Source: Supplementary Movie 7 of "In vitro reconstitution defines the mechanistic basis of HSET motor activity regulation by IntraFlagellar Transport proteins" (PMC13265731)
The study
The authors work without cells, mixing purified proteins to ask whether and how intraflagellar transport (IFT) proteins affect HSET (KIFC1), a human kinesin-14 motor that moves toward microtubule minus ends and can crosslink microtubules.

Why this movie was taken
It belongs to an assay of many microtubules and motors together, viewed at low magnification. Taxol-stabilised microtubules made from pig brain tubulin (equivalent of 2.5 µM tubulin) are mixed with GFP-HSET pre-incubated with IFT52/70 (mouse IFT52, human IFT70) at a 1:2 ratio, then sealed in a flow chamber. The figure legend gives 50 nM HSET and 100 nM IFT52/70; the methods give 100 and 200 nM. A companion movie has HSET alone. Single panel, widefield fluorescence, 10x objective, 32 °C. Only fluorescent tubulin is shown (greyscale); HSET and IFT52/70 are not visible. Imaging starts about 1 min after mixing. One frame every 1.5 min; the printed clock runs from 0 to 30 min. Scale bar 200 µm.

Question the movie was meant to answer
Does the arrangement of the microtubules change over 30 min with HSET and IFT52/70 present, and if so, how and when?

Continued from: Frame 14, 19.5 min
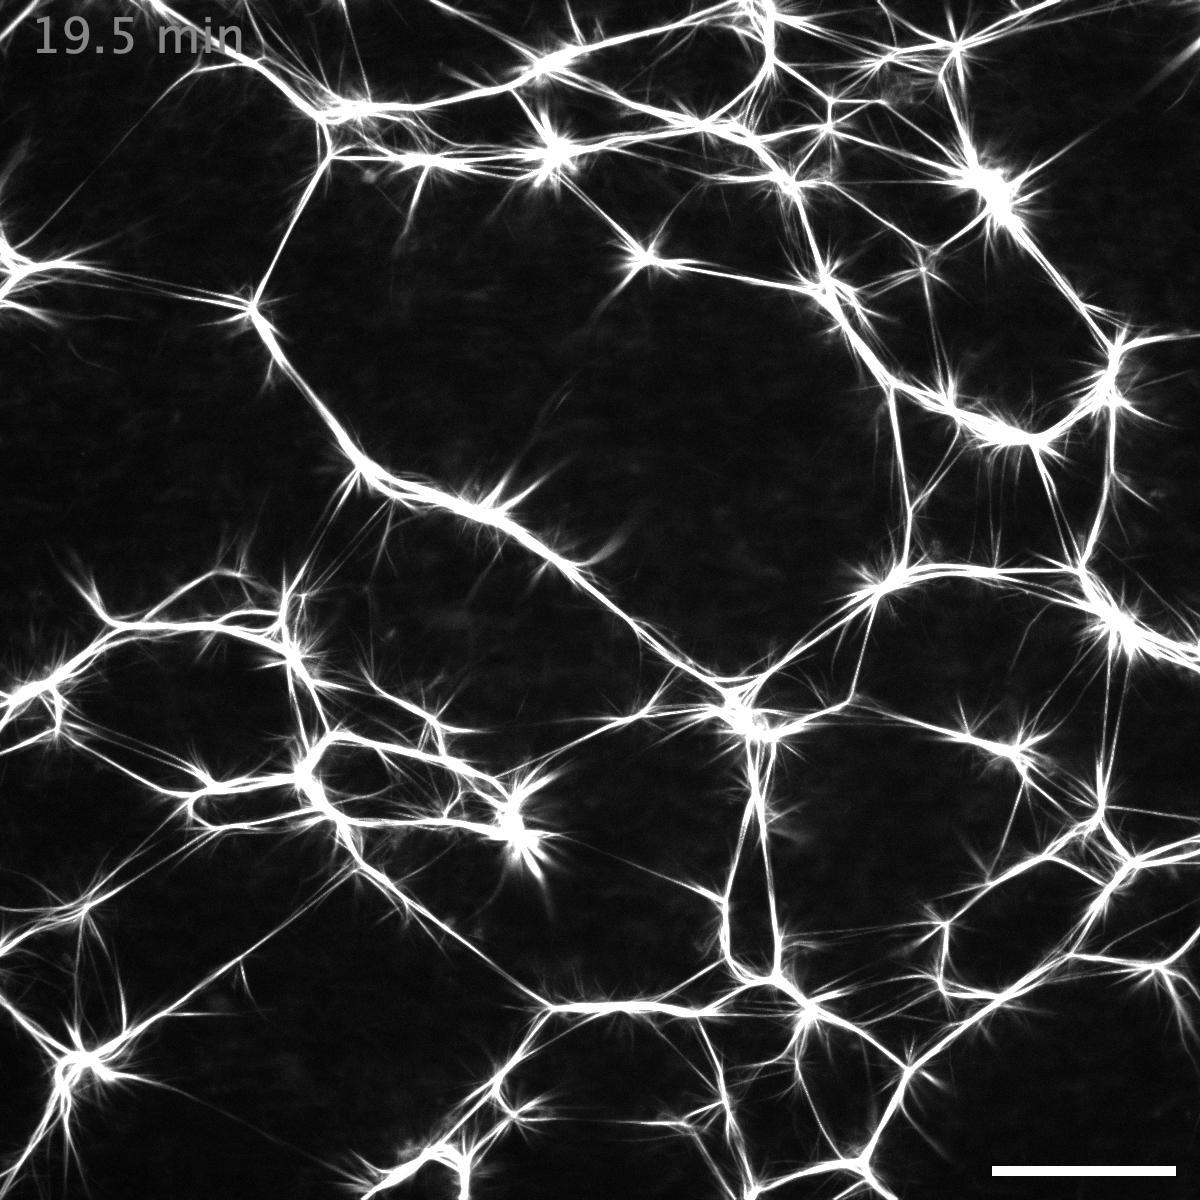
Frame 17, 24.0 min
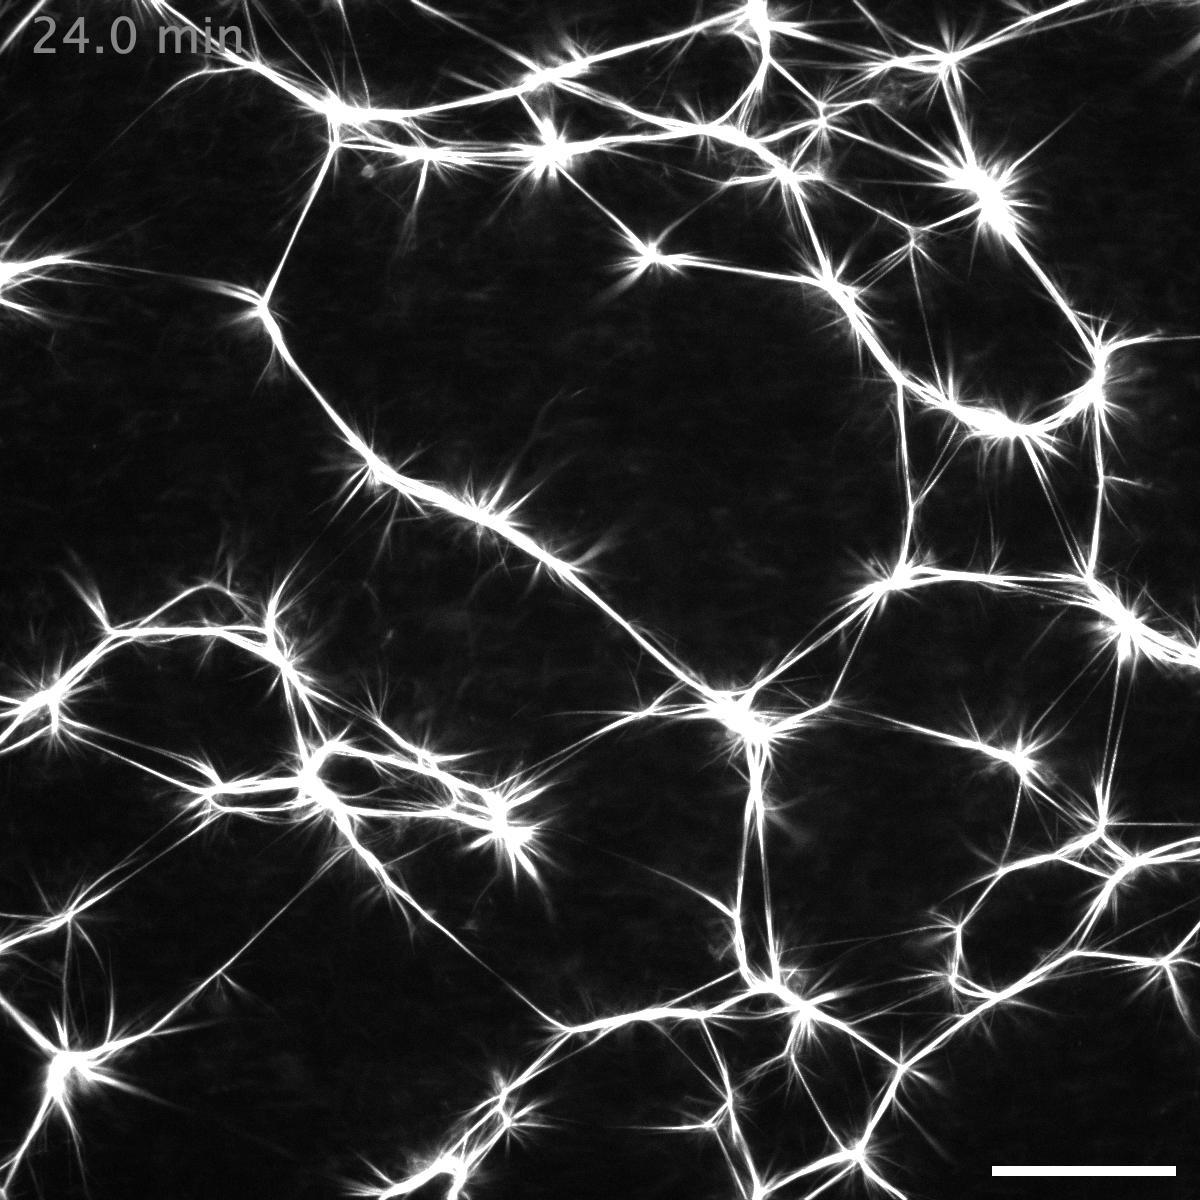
The network is starting to separate into more self-contained clusters, as weak links fade and the dense parts draw inward. The cluster left of the central junction shows this best. Its thin link to the loop below that junction dims in every frame and is only a hairline from 22.5 min, thick at the loop end and barely traceable near the cluster, though still continuous at 24 min. Its strands to the large cable and central junction also grow fainter. Its two ends approach each other by about 40 µm and the narrow loop at its far end nearly closes, so HSET is probably shortening and zipping bundles that now meet less outside resistance.

Elsewhere, the loop below the central junction narrows to about 35 µm, and the right-hand cable bends inward by about 15 µm. The strand from the left cluster to the lower cable thins while its lower junction shifts about 30 µm away, so this link, like the earlier one across the central gap, fades as its ends are drawn apart. That fits strain, or filaments sliding out of a shrinking overlap. The enlarged central gap changes little and major cables hold, so contraction remains local.

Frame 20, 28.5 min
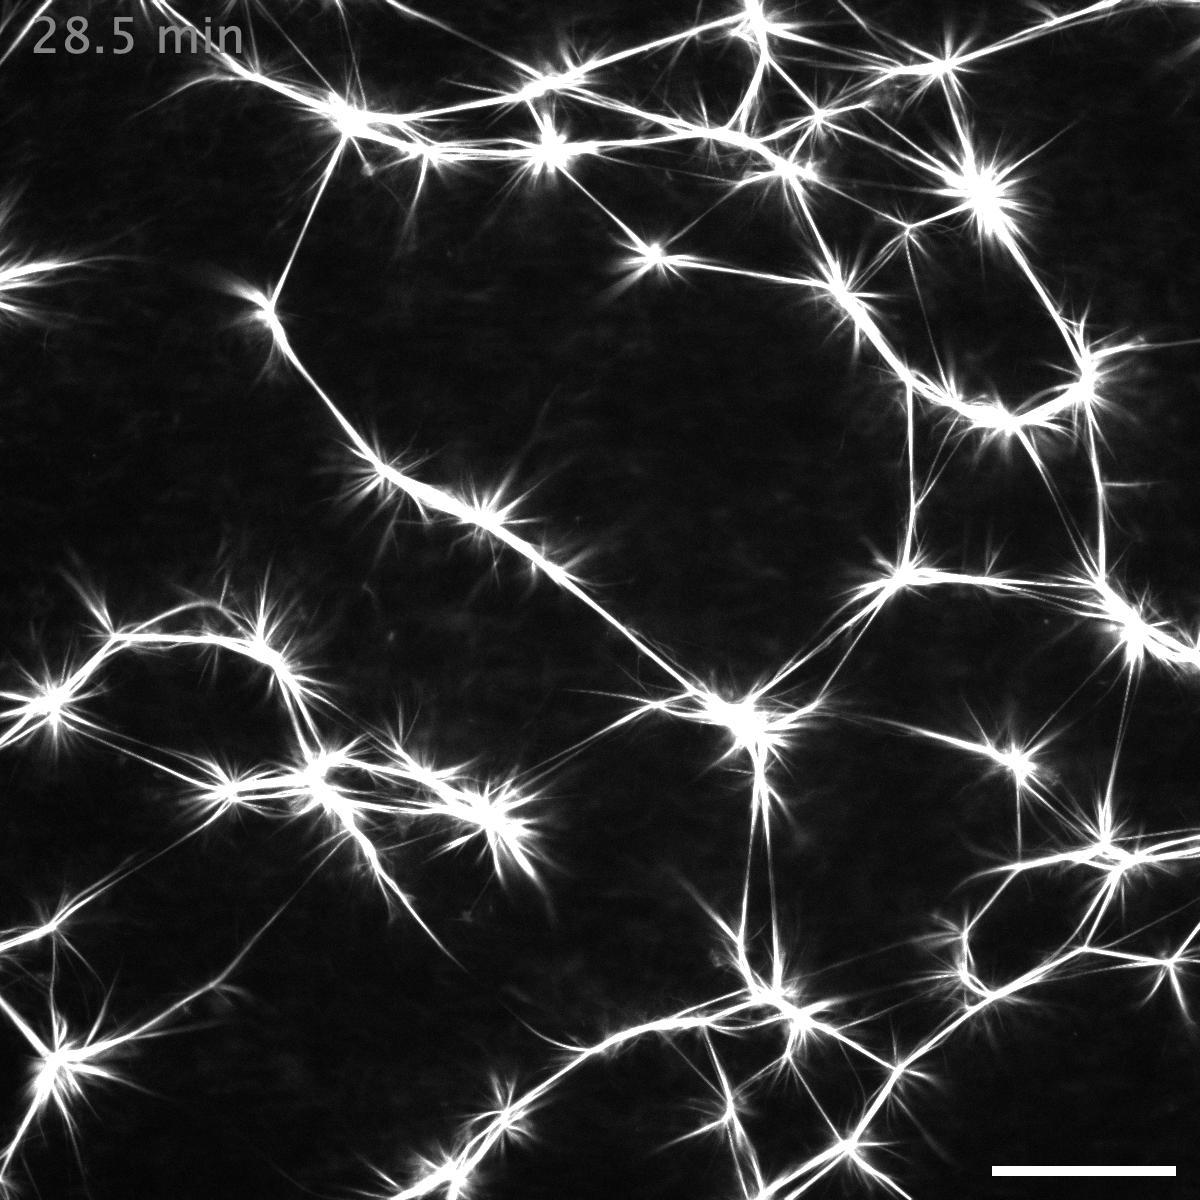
The left cluster loses two more anchors, each by thinning first and parting afterwards. Its hairline to the loop below the central junction is broken at 25.5 min, leaving a free tuft on the loop that shortens and blurs by 27 min. Its strand to the lower cable is very thin at 25.5 min, a bare hairline at 27 min and parted by 28.5 min, leaving two tapered tails pointing at each other across about 50 µm. The sharp corner it held in the lower cable rounds off and moves about 30 µm away, but at much the same pace before and after the parting, with no visible recoil. The link had shaped that corner, so it probably carried load earlier, but little at the end. Steady separation of its two ends probably slid the filaments out of a shrinking overlap, though loss of crosslinking motors could also part it. The link from the left-edge aster to the large cable's upper node also breaks, between 25.5 and 28.5 min.

Elsewhere, HSET probably keeps zipping: the loop below the central junction closes further from its top, the left cluster's elongated loop narrows as its ends draw about 30 µm closer, and the split cable at the bottom fuses. The main frame barely moves, so by 28.5 min rearrangement is mostly pruning and compaction within a still-connected web.

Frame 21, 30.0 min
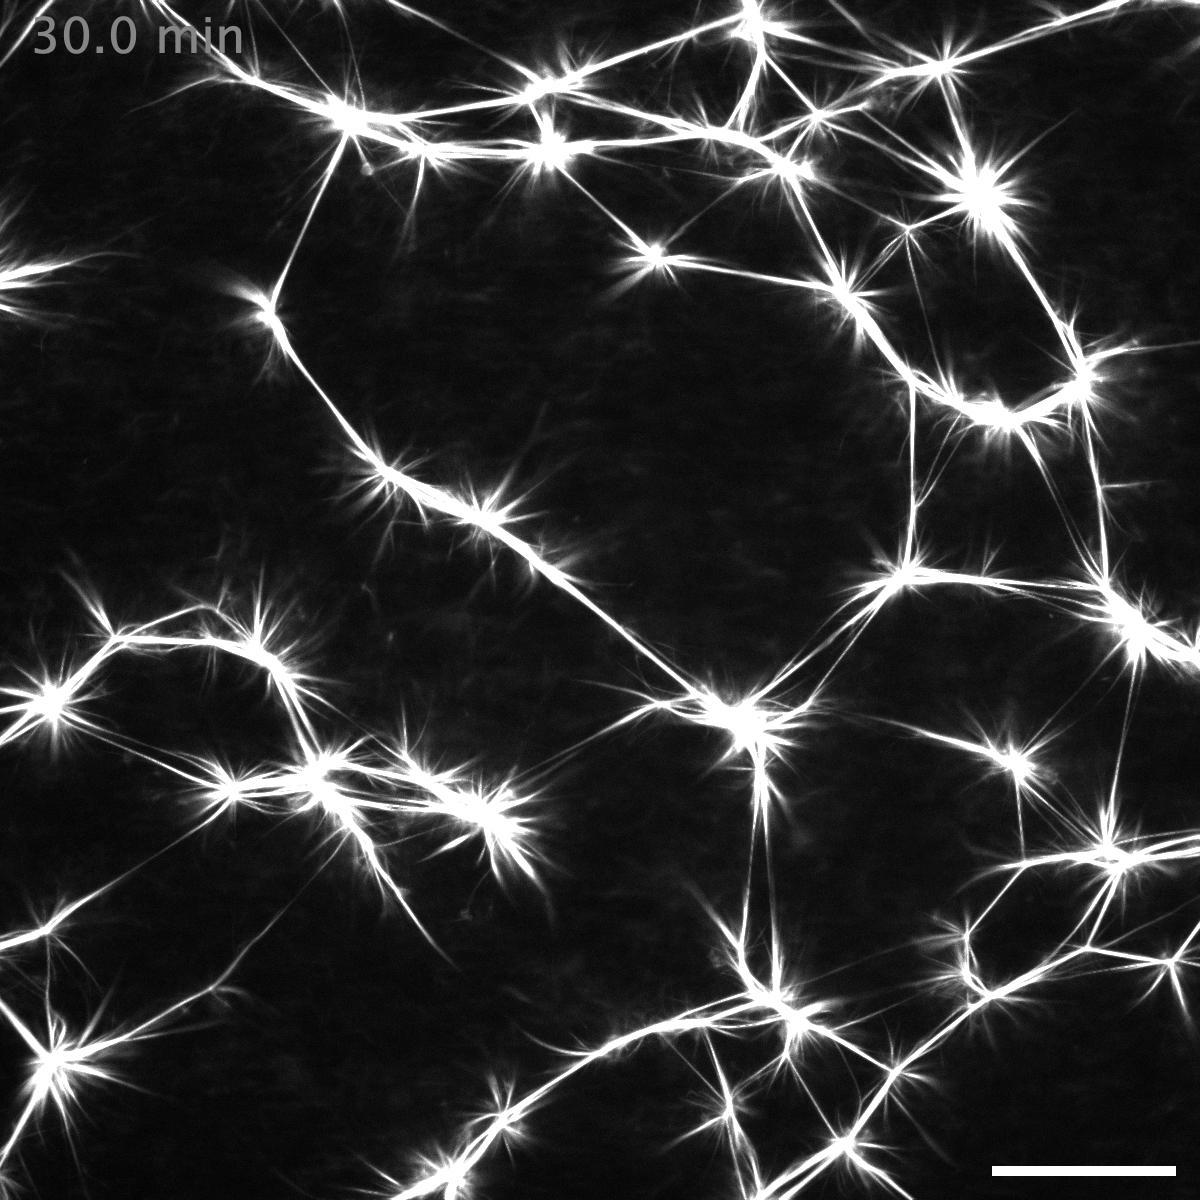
The web has nearly settled into its final form, with only slow pruning and tightening. The left cluster's remaining strands to the central junction and to the lower-left aster thin a little further but hold. Its free tail draws back by roughly 10 µm, and the opposing tail on the lower cable fades, consistent with HSET still zipping loose filaments into their parent bundles. Most other cables and nodes barely move.

Over 30 min, then, a fine mesh becomes a sparse, connected web of thick bundles and aster-like nodes. Roughly two-thirds of the gathering is done by 9 min, the arrangement changes fastest from about 7.5 to 12 min, and contrast levels off after about 18 min; later change is mainly link loss and local compaction. The brightest nodes are saturated, so late compaction may be underestimated. The slowing may reflect balanced tension, fewer free filaments to capture, dense crosslinking that resists sliding, or falling ATP; this movie cannot separate them. Nor can it alone show what IFT52/70 adds, or confirm that minus ends lie at the nodes.

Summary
HSET, which steps toward minus ends and can crosslink microtubules, probably turns a mesh of stabilised filaments into a tensed network by zipping neighbours into bundles and gathering filament ends into nodes. At 0 min the microtubules form a continuous fine mesh, only weakly biased toward one axis, with a few dense clumps. By 4.5 min they gather into bundles and nodes, with gaps up to about 150 µm. By 9 min they form a foam-like web of cables and bristly nodes, with a central gap of about 330 µm. From about 10 to 18 min the web prunes itself. Bundles in the central gap detach, the last strand across it parts between 15 and 16.5 min, neighbouring gaps merge into a space about 700 µm across, and parallel strands fuse. The upper node moves about 80 µm from 9 to 15 min, while its link thins, and hardly at all once it has parted. From 21 to 28.5 min the left cluster loses anchors: one link parts by 25.5 min and another by 28.5 min, each after thinning to a hairline. By 30 min change is slow, leaving a sparse, still largely connected web of thick cables and compact, aster-like nodes, without global collapse.

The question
The arrangement changes strongly: a fine mesh becomes a coarse web of bundles linking aster-like nodes. The movie shows this clearly. Comparing 0 and 9 min shows about two-thirds of the gathering, beginning by 1.5–3 min and fastest at 7.5–12 min; 15 and 16.5 min show gaps merging and cables condensing; 24 and 30 min show local compaction and link loss with the main frame preserved. How it happens is answered only partly. Zipping, node compaction and link failure are visible, but motors, filament polarity and force are not.

The companion HSET-alone movie also ends in bundles and aster-like nodes, so IFT52/70 is not needed for that outcome. That field reorganises more slowly: it is still mostly mesh at 9 min, and at 30 min it keeps faint meshwork between nodes and is about as uneven as this field was at 8 min. Faster, fuller gathering with IFT52/70 fits help to HSET, such as motor clustering. With one field each, different starting meshes and unknown display scaling, this remains suggestive. Contraction before imaging began was missed.

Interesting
1. Several initial clumps become or lie beside later nodes, including those in the left cluster, at lower left and at the right end of the web. Clumps may seed nodes by recruiting filaments. I am moderately sure of the match, less of cause, since at least the large upper-right node has no obvious precursor. Test: remove clumps by centrifugation, or add labelled ones.

2. Bristles occur along many cables at 9 min but concentrate at nodes by 30 min, with smoother cable between. In other work HSET made asters from non-growing microtubules only when soluble tubulin or beads clustered it [PMC6037785]; IFT52/70 could be another clustering agent, though HSET alone makes aster-like nodes here too. Motors may carry filaments along cables and sort their polarity; zipping alone could also smooth cables. Confidence is moderate for the pattern, low for sorting. Test: polarity-marked microtubules at higher magnification, and measured residual soluble tubulin.

3. Three long links thin for minutes before parting into free tails: across the central gap, and from the left cluster to the loop and to the lower cable. The lower cable's corner moves at a similar pace before and after its link parts, without visible recoil. This suggests overlap lost by sliding under little final load; motor detachment or filament breakage are alternatives. I am fairly sure of the thinning, unsure of mechanism. Test: laser-cut links at different thicknesses, and track speckled filaments while varying ATP or HSET.

